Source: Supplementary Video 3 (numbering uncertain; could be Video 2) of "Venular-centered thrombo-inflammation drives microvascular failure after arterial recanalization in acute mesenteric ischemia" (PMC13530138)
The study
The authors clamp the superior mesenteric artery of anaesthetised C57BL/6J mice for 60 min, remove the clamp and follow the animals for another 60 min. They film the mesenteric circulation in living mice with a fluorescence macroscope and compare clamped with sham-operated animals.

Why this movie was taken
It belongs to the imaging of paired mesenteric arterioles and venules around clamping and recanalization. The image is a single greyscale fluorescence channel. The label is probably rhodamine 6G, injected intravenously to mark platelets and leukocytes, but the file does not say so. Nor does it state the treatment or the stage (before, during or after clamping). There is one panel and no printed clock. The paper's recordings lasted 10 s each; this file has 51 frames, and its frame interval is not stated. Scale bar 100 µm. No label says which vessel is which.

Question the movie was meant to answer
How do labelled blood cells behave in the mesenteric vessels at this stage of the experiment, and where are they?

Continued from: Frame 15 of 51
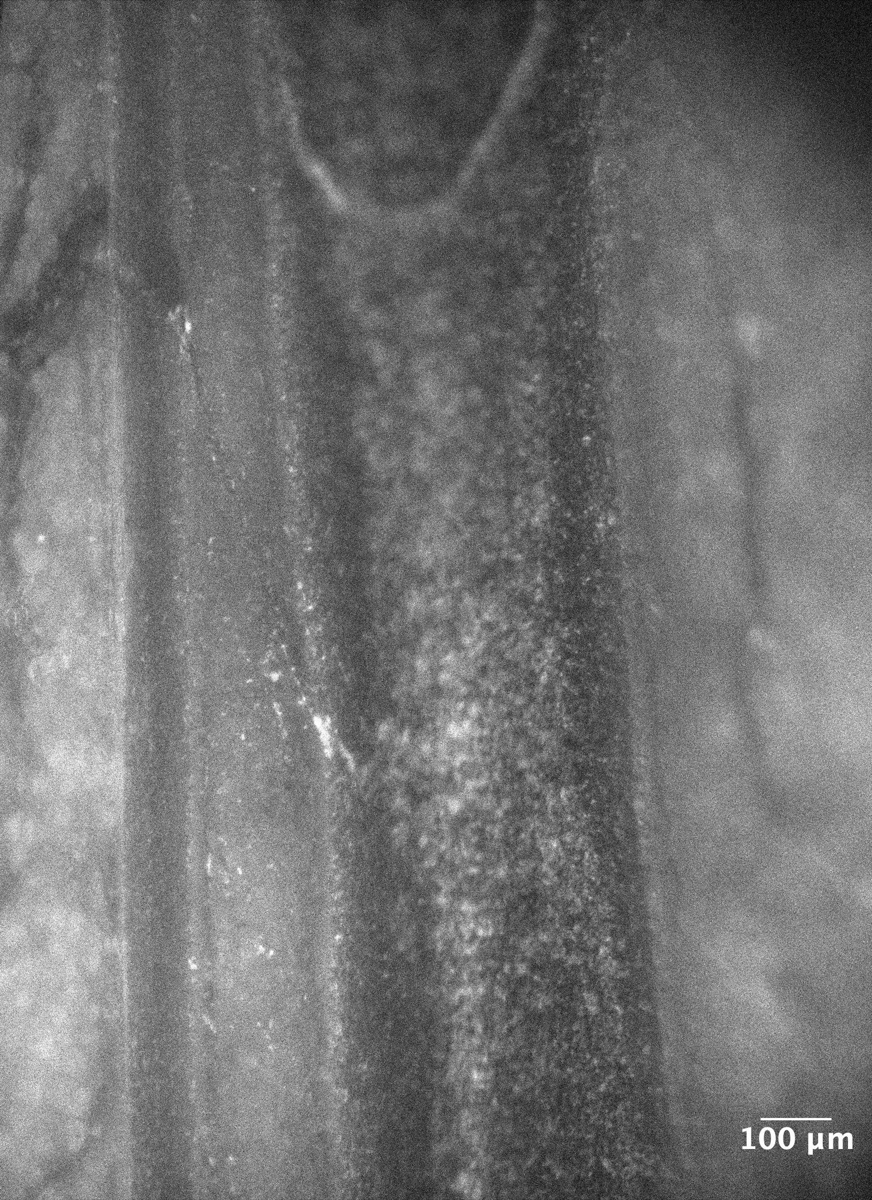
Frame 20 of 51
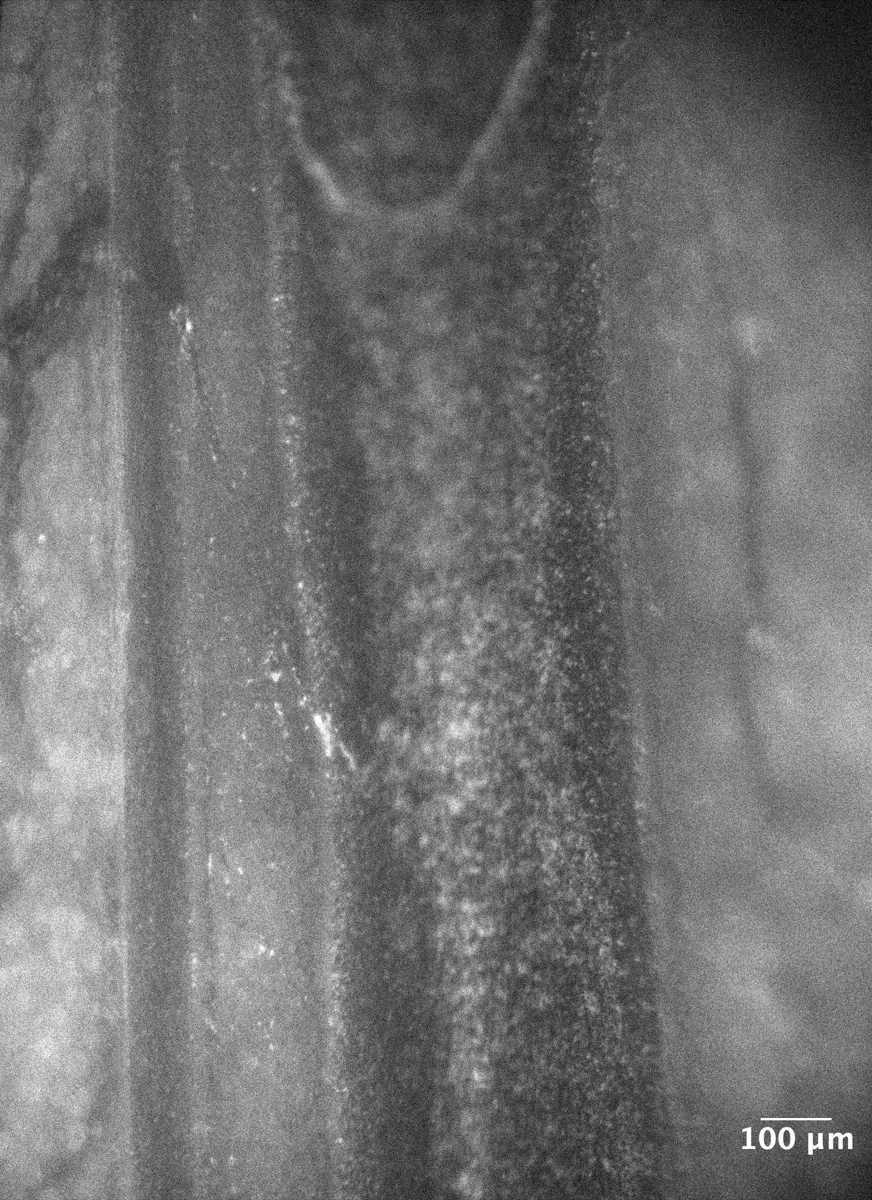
The vein's blood comes to a near standstill. After the swing its marginal cells still slide about 9 µm toward the crotch in the first frame and 3 µm in the next. From frame 17 to 20 they then hold almost exactly the same arrangement on both sides, about 0.6 s of rest if the file spans 10 s. Cells at opposite margins stop together, so this is arrest of the blood column and not adhesion of single cells.

The compact spot near the far margin dims but stays in place throughout, beside the halted grains. It could be attached or simply at rest with the blood.

The presumed artery behaves differently. Its labelled cell keeps going, by about 31 µm away from the crotch, near 30 µm/s, while the vein stands still. A leukocyte or small platelet clump rolling on the vessel wall would move like this. On the vein-facing wall another labelled spot stays within a few micrometres and flickers, as an attached cell or a labelled wall cell might do when the wall moves through focus.

The large bright cluster slides about 3 µm farther toward the crotch. The arms of the crotch stay nearly still.

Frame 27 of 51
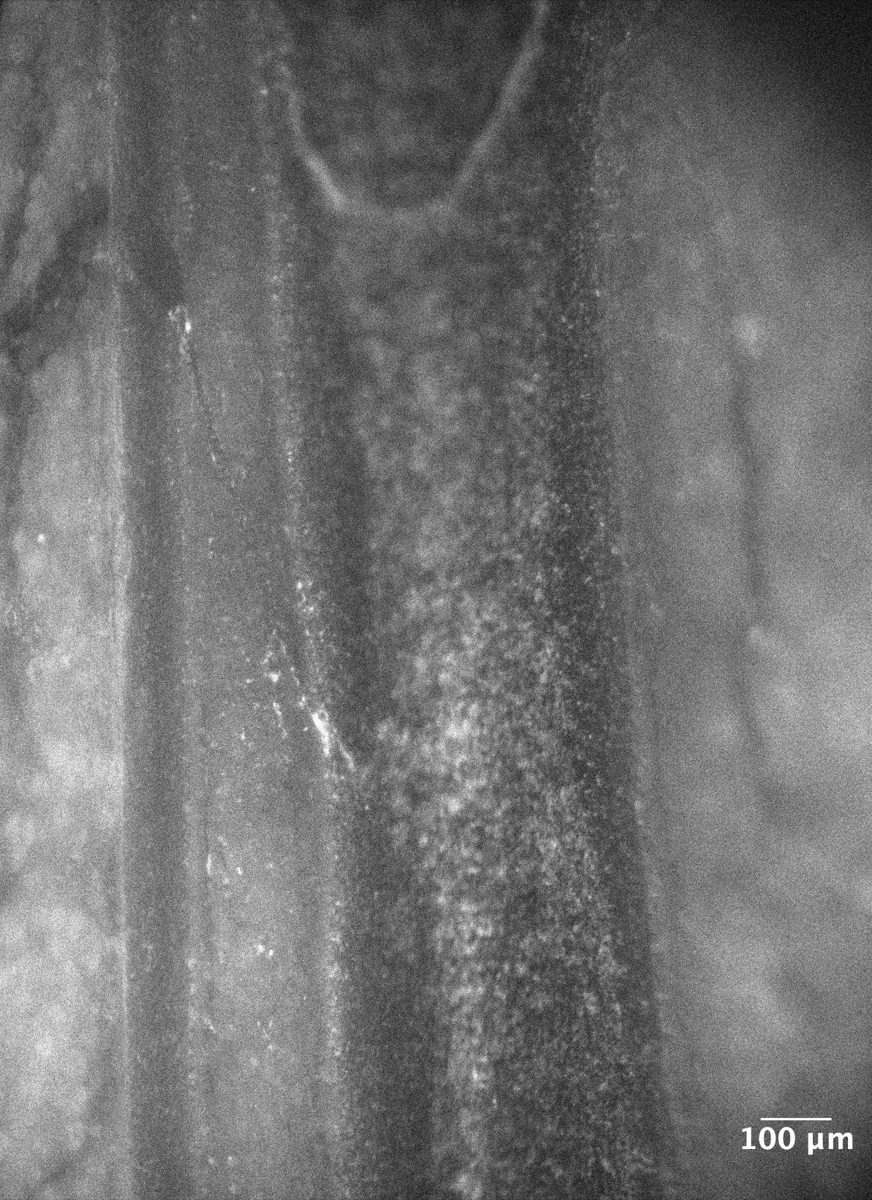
The vein's blood repeats its cycle of jolt, backward slide and rest. The marginal cells stay almost still until frame 21. At frame 23 the crotch arm swings outward by about 6 µm and the grain pattern is lost. From frame 24 the cells on both sides slide toward the crotch by about 6 µm per frame, and at frame 27 they are about to stop. The swing comes nine frames after the one at frame 14 and 11 after the one at frame 3, a period near 2 s if the file spans 10 s. Gradual slowing over several frames makes a much faster, undersampled beat unlikely; slow breathing under anaesthesia is the leading explanation. The coarse clusters follow none of this.

In the presumed artery the labelled cell covers about 39 µm away from the crotch. A second cell, farther toward the crotch, creeps about 7 µm and a third, near the outer wall, about 20 µm, all in the same direction, so slow one-way rolling is not confined to one cell. On the vein-facing wall the flickering spot keeps its place beside a neighbour that brightens around frames 21 to 24.

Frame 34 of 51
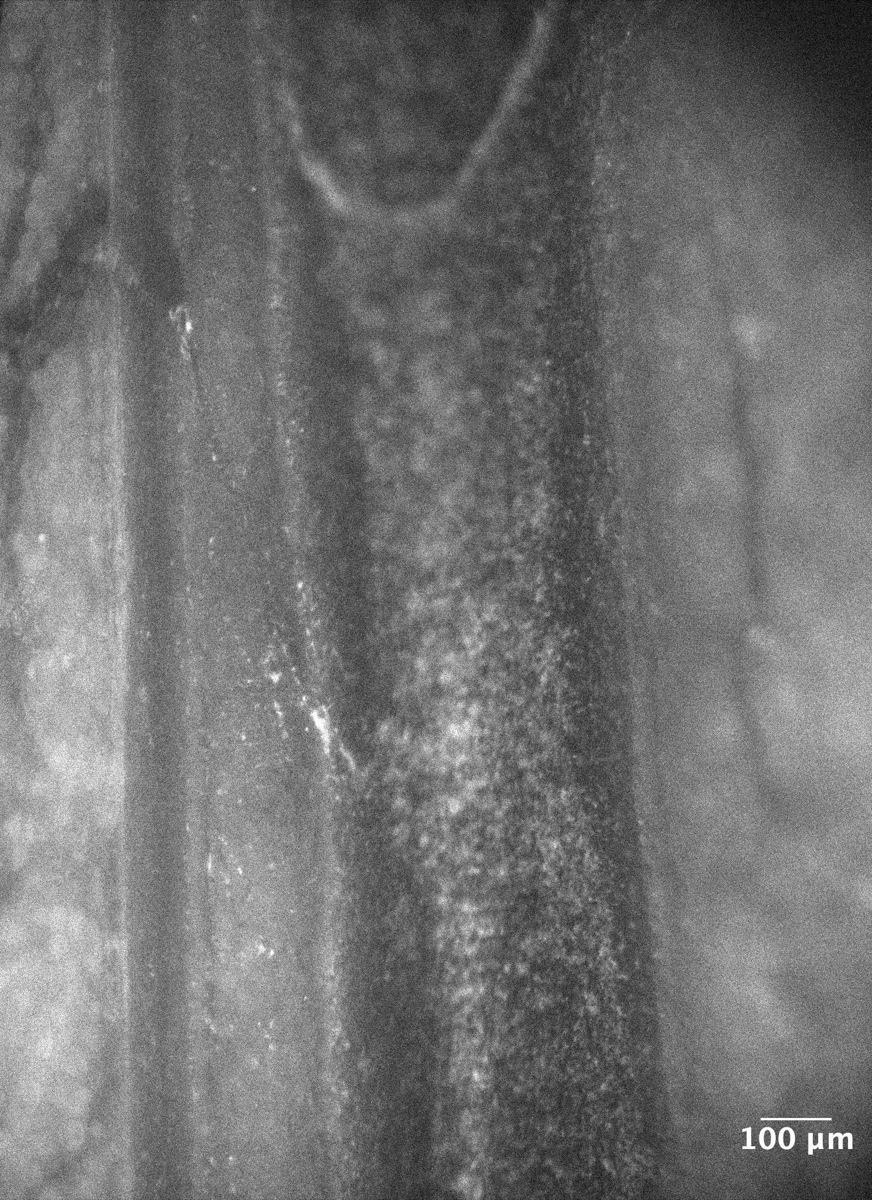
The vein's blood rests, reverses and is jolted once more. The marginal cells hold still to about frame 30, then slide away from the crotch by about 1 and then 3 µm per frame. In the last interval the crotch arm moves out by about 5 µm, the pattern is lost and the fine grains weaken along both margins. At the far margin some smear lengthwise, while the tissue spots and the central clusters stay sharp. Fast motion of the cells during the exposure explains this better than a loss of focus, though the wall may also tilt.

The swings near frames 3, 14, 23 and 34 are 11, 9 and 11 frames apart, about 2 s if the file spans 10 s, and each coincides with the same jolt of the blood. That supports a regular driver, probably slow breathing. The central clusters ignore it and so are not standing blood.

In the presumed artery the leading cell runs about 36 µm by frame 31 and then halts, a stop-and-go pattern typical of rolling cells. The slower cell creeps about 10 µm. At the vein-facing wall another labelled spot starts to move away from the crotch between frames 33 and 34.

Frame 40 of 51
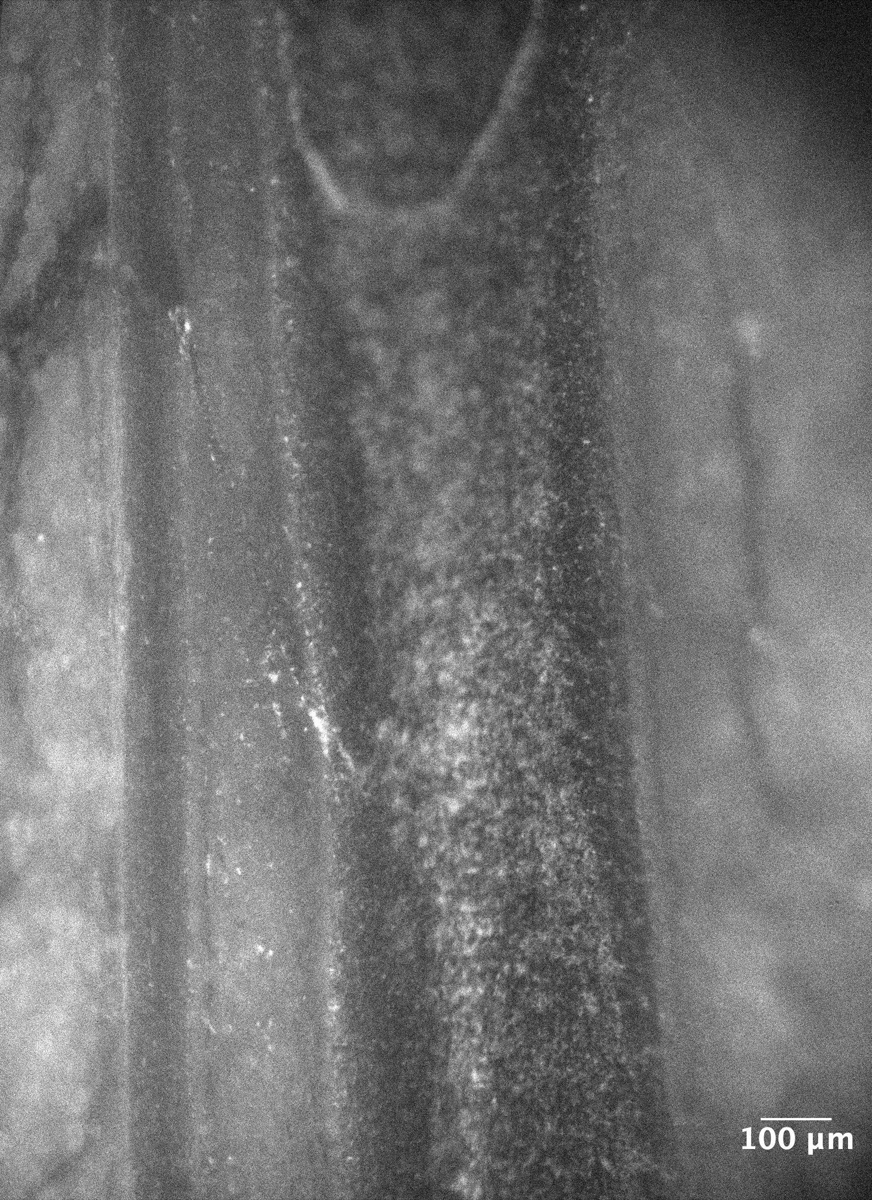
A labelled cell breaks into a run along the presumed artery's vein-facing wall. From frame 34 to 37 it covers about 90 µm away from the crotch, near 150 µm/s if the file spans 10 s, and then a spot rests at the end of its path. A cell whose bonds to the wall let go and that is then caught again would move like this, although its identity at the resting place is inferred. The leading cell in the lumen stays halted until frame 36 and then moves on, about 14 µm in all. The slower one advances about 13 µm.

In the vein the blood slides back toward the crotch after the swing, by some 30 to 40 µm over six frames on both sides, and is nearly stopped by frame 40. The crotch arm relaxes inward by about 7 µm over the same time, so the opening was a brief excursion rather than the start of dilation. Fine grains show up clearly again as the blood slows.

The coarse clusters keep the same arrangement while the blood beside them slides past, with no growing clump. They are held on the wall or are label in it.

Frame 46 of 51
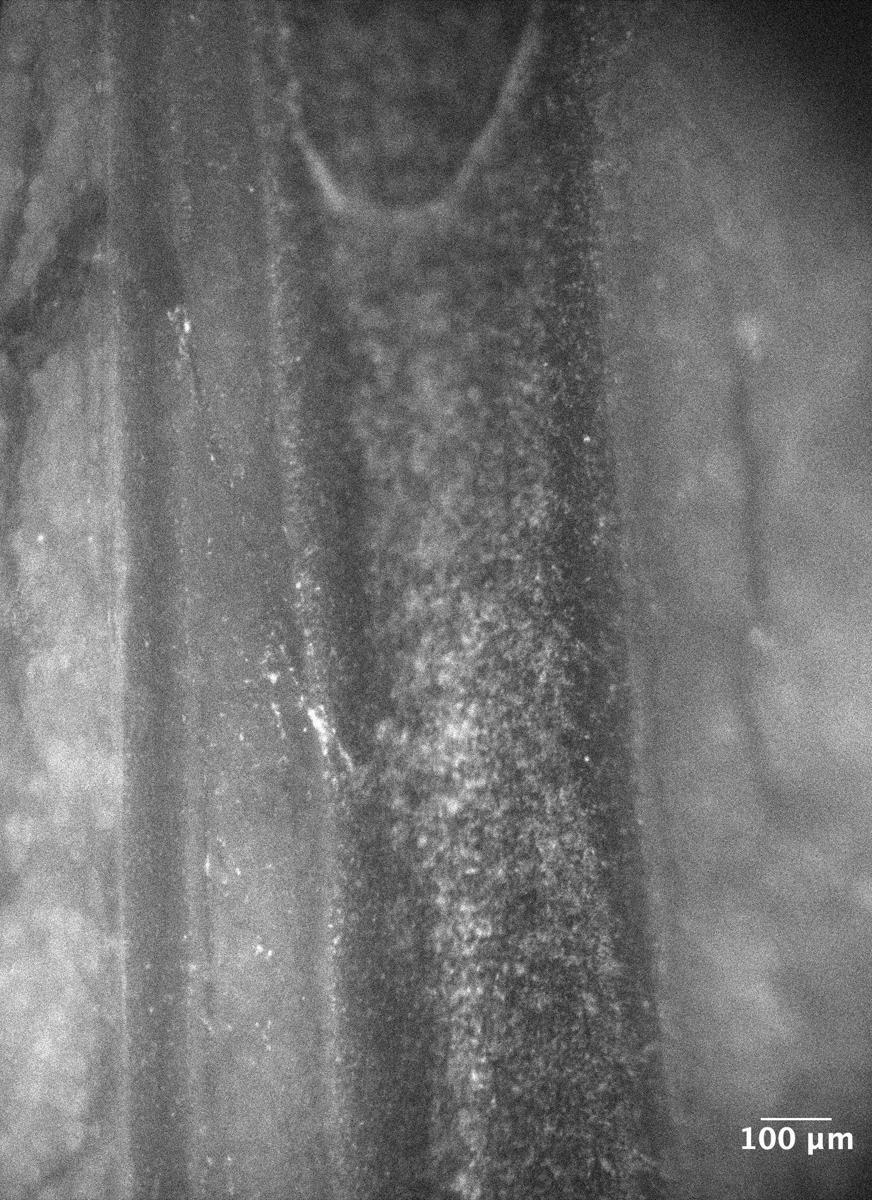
The vein's blood keeps to its cycle. The marginal cells stand almost still from frame 40 to 43. At frame 44 the pattern is lost and the crotch arm makes a small outward movement of about 7 µm, reversed by frame 45. The cells are then sliding toward the crotch again, by about 4 to 10 µm in the last interval. This jolt comes ten frames after the one at frame 34, as expected for a driver with a period near 2 s if the file spans 10 s. Slow breathing under anaesthesia remains the likeliest cause, even though the wall swings less than before. The coarse clusters in the middle and lower lumen keep the same positions and arrangement.

In the presumed artery the leading cell advances about 37 µm away from the crotch. The slower cell stops at about frame 43 and stays there, brighter than before, as a rolling leukocyte or platelet clump would when it is arrested on the wall.

On the artery's vein-facing wall, a close pair of labelled spots stands out at frame 45 and is weaker at 46. It stays in place, as attached or labelled wall cells moving through focus would.

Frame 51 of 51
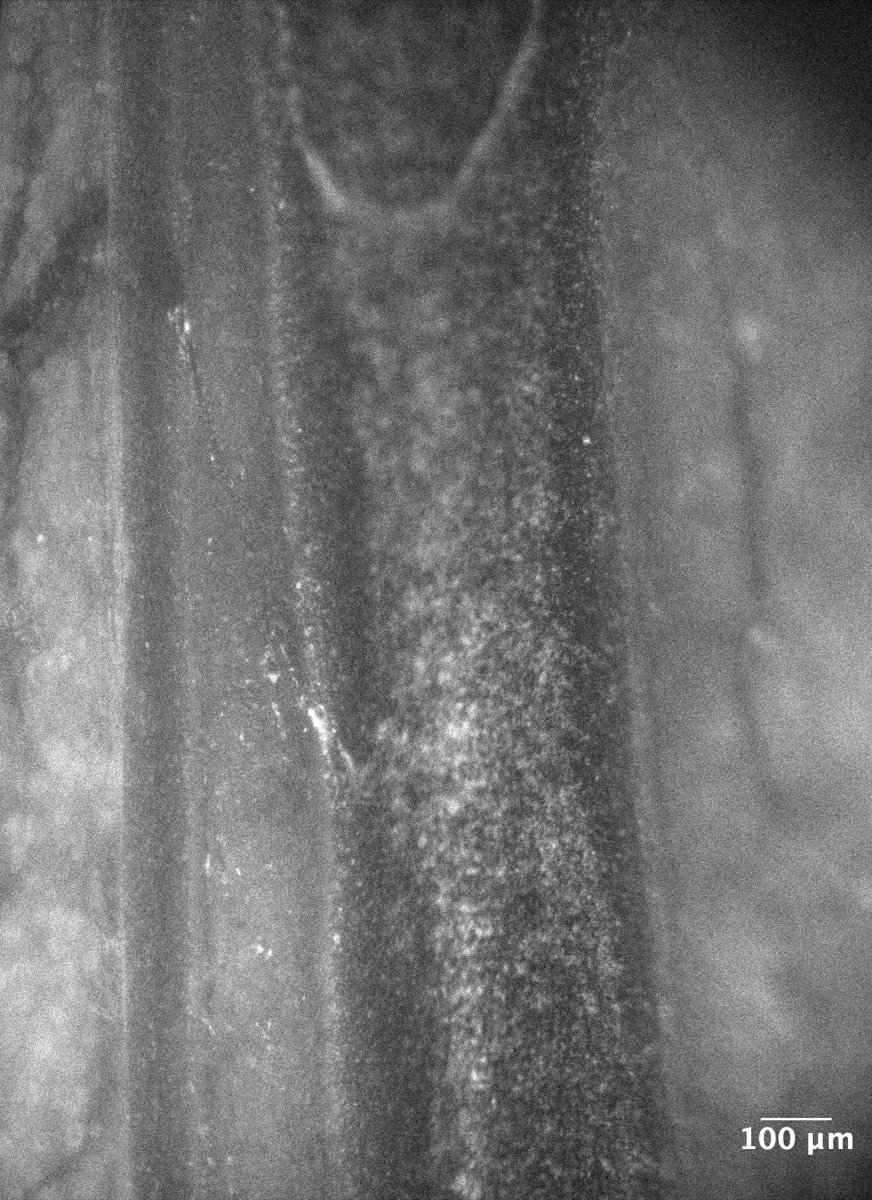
The vein ends the recording as it began, its blood shifting to and fro and its wall pattern fixed. The marginal cells slide the last few micrometres toward the crotch, stop at about frame 47 to 48 and turn, moving away from it by about 1 to 5 µm per frame. The coarse clusters keep their arrangement through frame 51, and no clump grows. Whether the repeated jolts add up to a small net advance cannot be read, because the cells are lost at each one.

Some margin spots mark fixed sites. On the artery-facing wall, one stays within a few micrometres from frame 46 to 51, roughly 290 µm beyond the large cluster, where spots recurred earlier. At the far margin, a compact spot seen at frame 46 is bright in the same place at 50 and 51. Attached leukocytes or platelet clumps, or labelled wall cells, moving through focus would do this.

In the presumed artery the leading cell advances another 23 µm away from the crotch while the other stays arrested. Slow one-way rolling and arrest thus continue beside a vein whose blood only oscillates. The clamping stage cannot be read from this movie.

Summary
Mesenteric arteries supply the gut wall and veins drain it. Ischemia can slow this flow and let platelets and leukocytes stick, especially to venous endothelium in other tissues. Here the broad vessel is probably a vein and its narrow partner an artery.

From frame 1 to 51 (about 10 s if the file matches the paper's recordings), the vein's blood is nearly stagnant and oscillates. Labelled cells along both margins move in step: a sudden jolt with each small swing of the crotch (frames 3, 14, 23, 34 and 44), a slide of up to 30–40 µm toward the crotch, a rest, and a slow drift back. The period is about ten frames, near 2 s, which suits slow breathing but was not measured against it. The coarse central clusters never join this motion, so they are held on the wall or are label in it, not standing blood.

In the presumed artery, several cells travel slowly and always away from the crotch. One covers about 255 µm, averaging 25 µm/s with stops; another creeps 50 µm and is arrested from frame 43; a third runs about 90 µm along the wall between frames 34 and 37.

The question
The movie answers much of it. Labelled cells lie suspended along the vein's margins, where they slosh back and forth; at fixed sites on both vein margins; in the presumed artery, where a few roll and stop; and perhaps in the fixed clusters across the vein and between the vessels. In two of the paper's other recordings, cells in the broader vessel pass as streaks about 30 µm long and rarely reappear in the next frame, so the sloshing here is not how this imaging shows flowing blood. No thrombus growth is visible.

Near-stagnant venous blood is what a clamped or poorly reperfused bed would be expected to show, but the file states no stage, treatment or marker, and the stage of the other recordings is not known either. The stasis therefore cannot be attributed to ischemia from this movie alone, and deeper, faster flow hidden beneath the wall pattern is not excluded. The speeds depend on the assumed frame interval.

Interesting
1. Cells roll and stop in the presumed artery, although arterioles usually support little or no leukocyte adhesion (PMC5438556). The motion is clear; the cell type and the vessel's identity are not. If the crotch is a venous confluence, these cells go the way the vein should drain, opposite to normal flow in a paired artery, so flow may be reversed or a vessel misread. CD41 and Ly6G antibodies, an arterial marker, and imaging before, during and after clamping would separate these.

2. The vein's blood and the crotch move on one rhythm while the base and nearby tissue hardly move. Breathing pressing on an almost pressureless vein is the most likely cause. The crotch may also be a fold or the edge of a partly collapsed segment, because the vein's outer edges hardly spread there. Faster imaging with respiration, ECG and venous pressure, and a brief ventilator pause, would test both.

3. The vein's fixed mosaic may be its own endothelium or wall cells, not blood cells. This is moderately likely, because it stays put while blood slides past. Co-labelling with CD31, CD41 and CD45, plus imaging before dye injection, would identify it.

4. The large bright cluster at the vein's edge slides about 10 to 15 µm toward the crotch, mostly in the first 20 frames, while a neighbouring strand keeps its place along the vessel. It could be tissue slipping against the vein wall, or a cell clump deforming; confidence is low. Markers for platelets, mast cells, macrophages and nerve would help.

